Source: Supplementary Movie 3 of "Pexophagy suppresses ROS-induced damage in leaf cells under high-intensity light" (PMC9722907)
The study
The authors use Arabidopsis thaliana plants with fluorescently labelled peroxisomes, comparing wild type with mutants in autophagy (ATG) genes under different light intensities, and ask how autophagy acts on peroxisomes in leaf cells.

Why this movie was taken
It belongs to a basic set of three time-lapse movies (wild type, atg2, atg7) of leaf mesophyll cells. This one shows the atg7(p4) mutant, which lacks normal function of the autophagy gene ATG7, after adaptation to normal-intensity white light (100 μmol m−2 s−1). Green is GFP-PTS1, a GFP sent into peroxisomes; magenta is chloroplast autofluorescence. It is a single merged panel from a confocal laser scanning microscope, with one image every 5 s for about 4 min, played at 5 frames per second. The clock at top left reads min:s. Scale bar 10 µm.

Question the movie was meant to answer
How are peroxisomes distributed in atg7 mutant leaf cells, and how do their position, movement and grouping behave over a few minutes?

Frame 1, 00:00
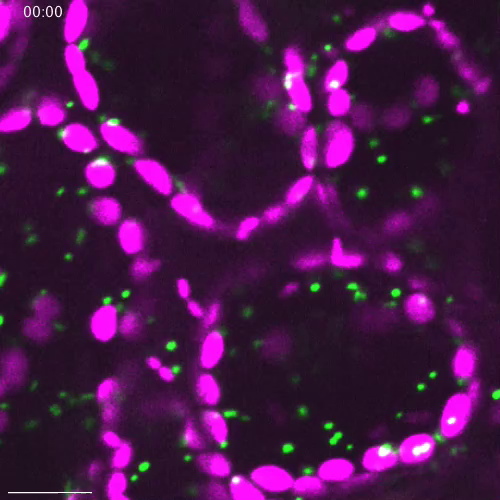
These leaf mesophyll cells hold their cytoplasm in a thin layer around a large central vacuole, so chloroplasts line the cell edges like beads around unlabelled interiors. GFP-PTS1 marks peroxisomes, which work with chloroplasts and mitochondria in photorespiration: they oxidise glycolate from chloroplasts, making H2O2 that catalase breaks down. In plant cells generally, myosin XI motors carry peroxisomes along actin, while light favours their attachment to chloroplasts. Worn or oxidised peroxisomes are normally removed by autophagy. ATG7 is the E1-like enzyme that activates ATG8 for attachment to the autophagosome membrane, so this mutant should be unable to clear them that way. The movie tests whether the retained peroxisomes still disperse and move, or stay put and group.

At the start, peroxisomes are abundant, mostly separate spots about 1 µm across. Some sit against chloroplasts or overlap them, giving bright patches along the lower and upper cell margins; these may be true contacts or organelles stacked in depth. Others lie away from chloroplasts, probably in cortical cytoplasm or strands crossing the vacuole. A few form pairs or small groups, including beneath the upper edge of the large lower cell. Whether these are lasting clusters or passing neighbours, one frame cannot say.

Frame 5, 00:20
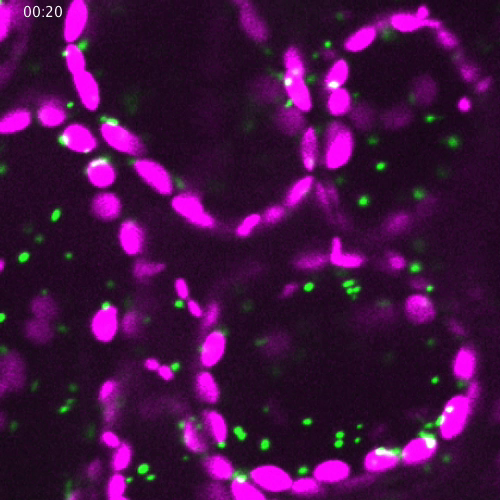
Loss of ATG7 has not immobilised the peroxisomes: within 20 s they separate into movers and stayers while the chloroplasts hardly shift. In the left-hand cell, two peroxisomes follow one another along the same oblique path, the leading one covering roughly 7 µm between 00:10 and 00:20, at nearly 0.7 µm/s. Another leaves a small chloroplast in the upper right cell at about 0.4 µm/s, and one below the large cell's upper margin advances steadily at about 0.2 µm/s. Such sustained, directed travel argues against diffusion and fits myosin-driven transport on actin or streaming cytoplasm.

Other peroxisomes only jostle. The small group under the large cell's upper edge rearranges without dispersing, so it outlasts a chance passing, though what holds it is unclear. Peroxisomes on several chloroplasts in the upper half also stay put, supporting tethering, whereas a patch over a lower-right chloroplast splits and shifts, so not every overlap is fixed.

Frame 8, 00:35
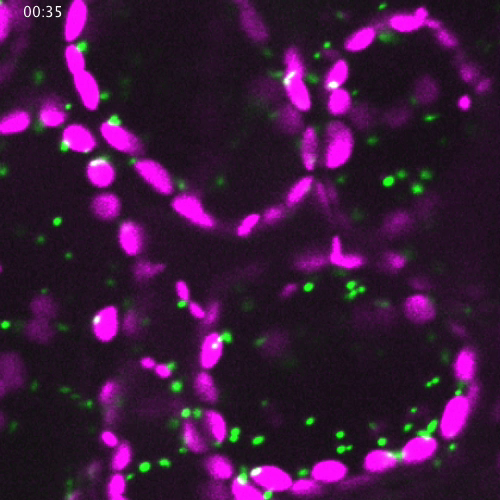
Peroxisomes in this mutant are switching between travelling and holding on, so chloroplast contact is partly reversible. In the left-hand cell, the trailing peroxisome follows its leader's path almost to the leader's earlier position, as expected for a shared actin track or cytoplasmic stream. It slows to about half its initial pace. The leader meanwhile nears a rounded chloroplast that carries a cap of peroxisomes, and only a dim spot is left at that chloroplast's lower margin by 00:30, probably the leader docking slightly out of focus.

Below these, one peroxisome creeps from the tip of a lone chloroplast down its flank without letting go, suggesting adhesion that permits sliding. Along the large cell's lower right margin, patches over two chloroplasts disappear as peroxisomes appear in nearby cytoplasm, suggesting release, though movement in depth could contribute. Others come to overlap chloroplasts on its left and lower margins.

Grouping is equally uneven: the group under the large cell's upper edge persists, a loose group assembles in the upper right cell after 00:25, and one in the lower left strings out. Proximity alone therefore does not show stable aggregation.

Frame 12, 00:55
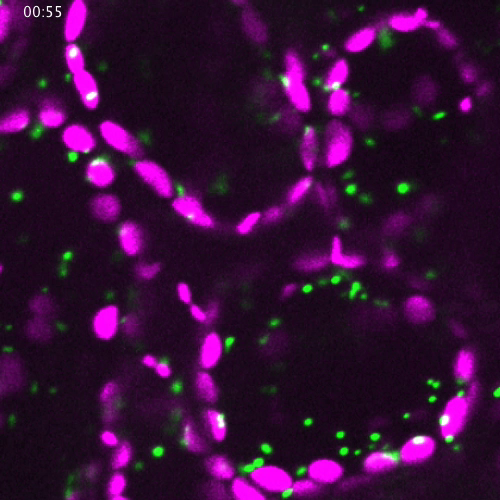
Peroxisomes in this mutant now show a fuller cycle of travel, docking, sliding and release. In the left-hand cell, the trailing peroxisome seen earlier speeds up again and reaches a rounded chloroplast by 00:50, where it slows at the margin, so its track may have delivered it to a docking site. That chloroplast keeps its original peroxisome cap throughout, a good case for a stable tether.

Elsewhere contacts are looser: the peroxisome on the lone chloroplast reverses to the tip and leaves, and another runs the length of a small chloroplast and off its far end. Adhesion weak enough for motors or streaming to overcome would explain this, though actin lying along the chloroplasts could also guide them. New bright peroxisomes enter the left-hand cell at roughly 1 µm/s.

The loose upper-right group breaks up by 00:50, so it was a passing encounter, whereas the group beneath the large cell's upper edge persists. Losing ATG7 therefore does not make every grouping permanent.

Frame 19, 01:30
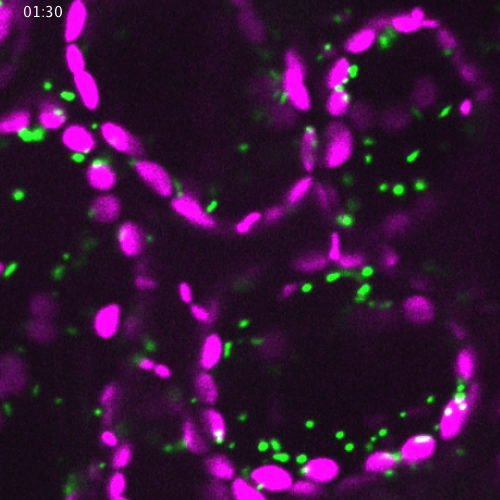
Peroxisomes in this mutant can anchor without a chloroplast in view, so chloroplast tethering is not the only possible brake. Two free peroxisomes above the large cell's lower margin, and one in the left-hand cell, barely move for 35 s while others travel past. They may be held by ER or cortical actin, or sit over a chloroplast outside the focal plane.

Chloroplast contacts range from lasting to transient. The caps on the rounded left-hand chloroplast and on one at the large cell's lower right persist. On the large cell's lower left margin, peroxisomes slide together toward one chloroplast's tip between 01:10 and 01:20. Those on the two end-to-end upper-left chloroplasts shift to the edge by about 01:10 and then lie free beside them, consistent with release. A peroxisome reaches a chloroplast on the large cell's upper edge at 01:05 and by 01:30 has slipped to its lower rim, next to the persistent group.

Grouping remains dynamic too: a compact cluster of about four in the upper right cell opens within seconds of 01:15, while a new group gathers beside the far-left chloroplasts. Beneath the upper right cell's top chloroplasts, a blurred patch of peroxisomes present for about a minute grows and sharpens, suggesting another gathering.

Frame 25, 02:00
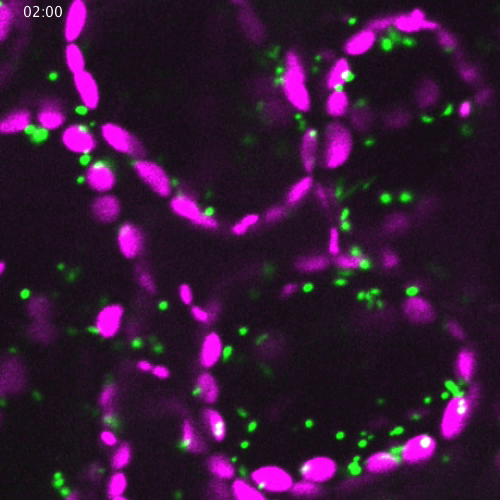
Peroxisomes in this mutant still pass between groups and chloroplasts, so even the most persistent group exchanges members. From the group beneath the large cell's upper edge, one peroxisome appears to move off at 01:40, reaches the neighbouring rounded chloroplast within about 10 s, and then stays at its margin. Fast travel ending in an abrupt stop suggests capture by a tether. The rest stay together as several small spots.

In the left-hand cell, another peroxisome takes the same oblique path as the earlier leader and follower, from 01:35, and reaches the flank of the same capped chloroplast by 02:00. Repeated use of one route and one destination favours a lasting actin track.

On the lower margin, peroxisomes reach a chloroplast by 01:40, cross its face and gather in the gap beyond by about 01:55, again fitting guided transport. The lower-right cap splits at 01:55 and one round spot remains, so individual members may leave, whereas the two free peroxisomes above the lower margin stay anchored.

Under the upper right cell's top chloroplasts, the gathering roughly doubles in area in these 30 s, to nearly 6 µm². Peroxisomes are accumulating there, or rising into focus, faster than they leave.

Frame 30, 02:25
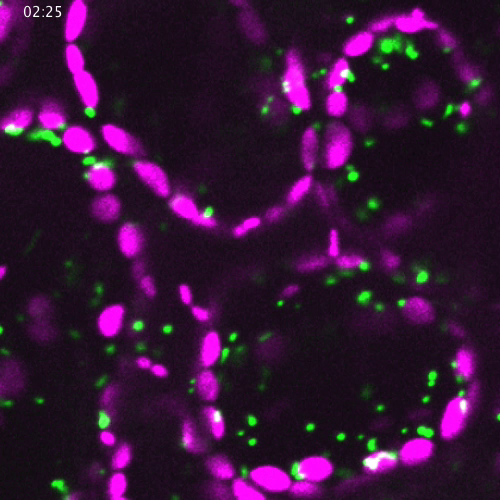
Peroxisomes in the upper right cell have now built the largest gathering in view, where no single organelle can be made out. Beneath the top chloroplasts, bright lobes press together and smaller spots lie alongside, the whole reaching about 9 µm² by 02:25 against less than 1 µm² for a typical peroxisome. Leaf peroxisomes are known to aggregate in atg7 mutants (PMC3986517), so this is probably such an aggregate forming, although its first members came up from below focus.

Along the large cell's lower margin, transport continues with stops. The group that had gathered in the gap moves onto the next chloroplast between 02:00 and 02:10, then stays there as a bright patch. The last member of the lower-right cap slides to the edge by 02:05, meets a free peroxisome at 02:15, and both lie clear by 02:20 as a close pair. The peroxisome captured near the upper margin drifts off from 02:15 while another takes a place at that chloroplast, so its docking was brief.

The group below the upper edge becomes one compact bright body and a smaller neighbour by 02:05, probably through tight packing or focal loss; fusion is not shown. The two anchored free peroxisomes still barely move.

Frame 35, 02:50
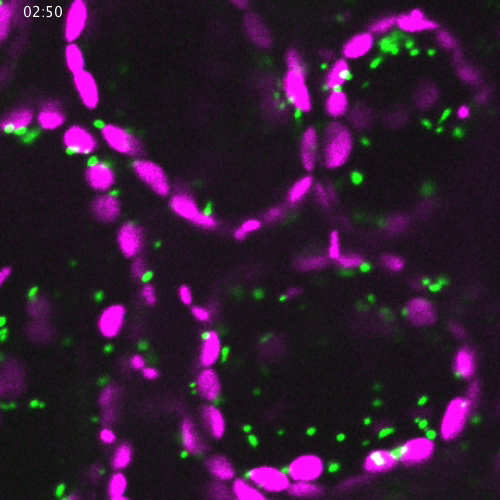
Peroxisomes in this mutant can leave tight groups, so compaction does not bind them permanently. Near the large cell's upper edge, the bright body opens into several separate spots by 02:30, and one moves toward the adjoining chloroplast by 02:35. Tight packing therefore explains that body better than fusion. Beyond the neighbouring rounded chloroplast, a chain of at least three peroxisomes comes into view by 02:45, where a blurred body had been; whether it spread or rose into focus is unclear. The gathering in the upper right cell, by contrast, keeps its bright core and sheds or gains only small outliers.

On the lower margin, peroxisomes again cross a chloroplast and emerge beyond it, while the patch on the next one stretches toward its neighbour. A peroxisome beside the large cell's left margin elongates at 02:45, and by 02:50 one sits on the adjacent chloroplast tip, probably the same one after rapid transport. Elongation could be scan smear or a peroxule, the tubular membrane extension plant peroxisomes make (PMC4740372).

Docking still varies: far-left peroxisomes reach a neighbouring chloroplast by 02:30 and some remain, whereas the bright patch on one lower-left chloroplast vanishes by 02:40. The original cap on the rounded left-hand chloroplast shrinks from 02:35 as a neighbouring peroxisome slides against it. The two anchored free peroxisomes hardly move.

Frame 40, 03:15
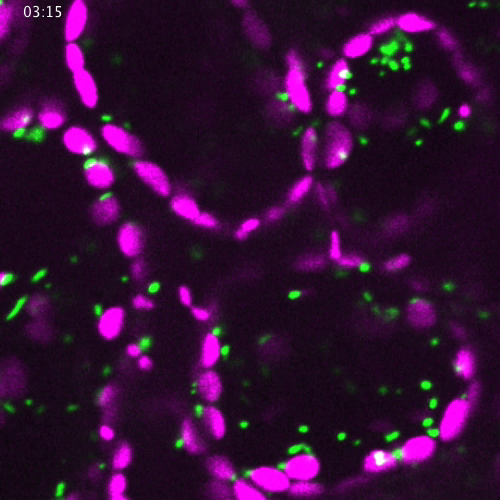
Peroxisomes from the large cell's long-lived upper group loosen and dim but do not disperse: about three faint spots stay near their earlier place at 03:15. Their fading is therefore at least partly movement in depth, and the group has outlasted three minutes. The chain beyond the neighbouring rounded chloroplast is more fleeting, thinning to one spot by 03:05. A peroxisome that reached the upper-edge chloroplast at 01:05 still sits on its lower rim, so some docking lasts over two minutes.

In the upper right cell the gathering reaches nearly 12 µm², its bright core now fringed by separate peroxisomes; it holds members without sealing them together. On the rounded left-hand chloroplast, the neighbouring peroxisome takes over most of the cap by 03:05, so the cap persists through exchange.

In the left-hand cell, a compact group strings out along one straight line between 03:00 and 03:15, as expected if its members share an actin bundle and move at different speeds. A free peroxisome in the upper right cell reaches the lower flank of the nearest chloroplast by 02:55 and stays, fitting transport ended by tethering. A peroxisome near the left edge appears as a rod nearly 4 µm long at 03:15, suggesting stretching, although alignment with a neighbour or scan smear could look similar. The two anchored free peroxisomes remain.

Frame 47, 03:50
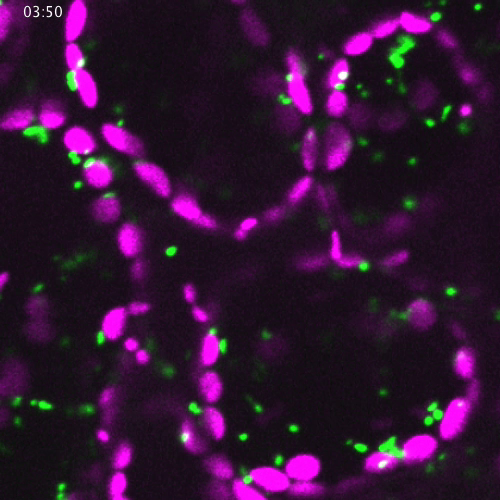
Peroxisomes are still regrouping late in the movie, and long anchoring proves reversible. Of the two free peroxisomes held above the large cell's lower margin, one stays within about 0.6 µm until 03:20, then covers more than 3 µm between 03:25 and 03:30 and joins a group forming between the two lower-right chloroplasts. Another follows by 03:50. Capture of successive arrivals is how a cluster could grow.

In the upper right cell, the gathering shrinks from about 12 to 8 µm² and draws into a compact, branching chain by 03:45, partly through outlying members leaving focus. The large cell's old upper group also contracts, into a small knot against the rounded chloroplast by 03:40, before dimming.

Contact with chloroplasts remains mobile. In the left-hand cell, a peroxisome slides down the flank of a large chloroplast and stops at its far end by 03:40. Another takes the familiar oblique path from 03:25 and is close to the capped chloroplast by 03:50, as its predecessors were. Others arrive at the junction of the upper-left end-to-end chloroplasts by 03:40 and remain.

The rod at 03:15 may have been aligned neighbours: another there at 03:40 resolves into separate spots within 5 s. Whether peroxisomes are more abundant or clustered than normal needs the wild-type movie.

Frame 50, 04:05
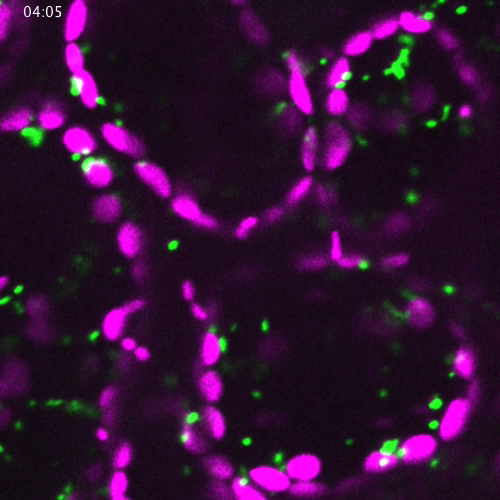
Peroxisomes in this mutant still alternate between docking and directed travel at about four minutes. At the junction of the two upper-left chloroplasts, one peroxisome runs down the lower chloroplast to its tip by 04:00 and appears just beyond by 04:05, while the others shift onto that chloroplast's upper part, so neighbours at one site can move independently. The latest traveller on the oblique path reaches the capped chloroplast by 04:00 and merges with the cap by 04:05, showing how a cap gains members. The peroxisome at the end of the large left-hand chloroplast separates from it by 04:05, another brief dock.

The second anchored free peroxisome, held above the large cell's lower margin for over 3.5 minutes, leaves by 03:55. Anchors there are strong but reversible, perhaps released when a motor engages. In the left-hand cell, peroxisomes align into a straight convoy and advance together by 04:00, then fade, probably leaving focus, again fitting a shared actin bundle.

The lower-right group tightens into one bright body, and the branching upper-right chain holds together; a thin strand hangs from it at 03:55, possibly a peroxule. Without ATG7, motility, reversible docking and variable grouping therefore coexist; clusters may be retained defective peroxisomes, but GFP-PTS1 cannot show this.

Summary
Mesophyll chloroplasts line the thin cytoplasm around each vacuole, and GFP-PTS1-marked peroxisomes shuttle among them. Directed runs of about 0.2–1 µm/s, already clear by 00:20, fit myosin-driven movement on actin or streaming, though actin was not imaged. In the left-hand cell, four peroxisomes in turn take one oblique path to the same chloroplast (00:10–00:50, 01:35–02:05, 03:25–04:05), favouring a lasting track. Chloroplast contact, and probably other anchors, interrupt this traffic. One peroxisome stays on a chloroplast rim at the large cell's upper edge from about 01:10 to the end. Others dock, slide and leave. Two free peroxisomes barely move for over three minutes, then depart (03:25, 03:55).

Peroxisomes also gather. In the upper right cell, a patch first seen below focus grows from about 2 µm² at 00:55 to nearly 12 µm² by 03:20, then condenses into a branching chain of about 8 µm². A second dense group forms between two lower-right chloroplasts from about 03:30, and a smaller one beside the far-left chloroplasts lasts from 01:20. The group below the large cell's upper edge compacts, reopens, dims and ends as a knot against a rounded chloroplast (02:05–03:40). Removal and oxidation were not visible.

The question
In these atg7 cells, peroxisomes occur singly, on chloroplasts and in groups, mainly in the peripheral cytoplasm. Most alternate between travel and rest. Grouping ranges from passing encounters to a few aggregates lasting minutes, and members can enter or leave (01:40, 03:30). Aggregates are thus occasional, and coexist with many motile single peroxisomes.

The companion wild-type movie shows roughly a third as many bright peroxisome objects per area, and its largest objects average about 2 µm² against 6–7 µm² here. After 30 s, about 70% of bright peroxisome area is still occupied in wild type but about 40% here, so these peroxisomes are not less mobile. The atg2 movie instead shows large aggregates that hardly move. Each comparison rests on one field, and imaging settings may differ. A single focal plane cannot separate contact from overlap in depth, or departure from focal loss. GFP-PTS1 cannot show whether clustered peroxisomes are damaged; in atg2 leaves, aggregated peroxisomes are highly oxidised and hold inactive catalase (PMC3986517).

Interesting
First, the upper-right gathering grows for over two minutes, then condenses (00:55, 02:25, 03:20, 04:05). Peroxisomes may converge where actin tracks meet, or adhere to one another. The gathering is clear; recruitment is moderately likely, since its first members rose from below focus. Fast z-stacks with labelled actin and latrunculin treatment would test it.

Second, the rounded left-hand chloroplast keeps a cap whose members change: the first cap shrinks from 02:35 as a neighbour takes over by 03:05, and a traveller joins at 04:05. A persistent docking site fed by one track would explain this. The exchange is fairly clear; the docking site is a guess. Photoconverting the cap would measure exchange, and optical tweezers adhesion.

Third, two small chlorophyll-containing bodies near the left-hand cell's lone large chloroplast shift by roughly 4 µm over the movie, while most large chloroplasts hardly move (00:00, 03:15, 04:05). They may be small plastids, or edges of larger chloroplasts cut by the optical section. I am fairly sure of the displacement, but not of their identity. Z-stacks with a stromal or envelope marker would decide.

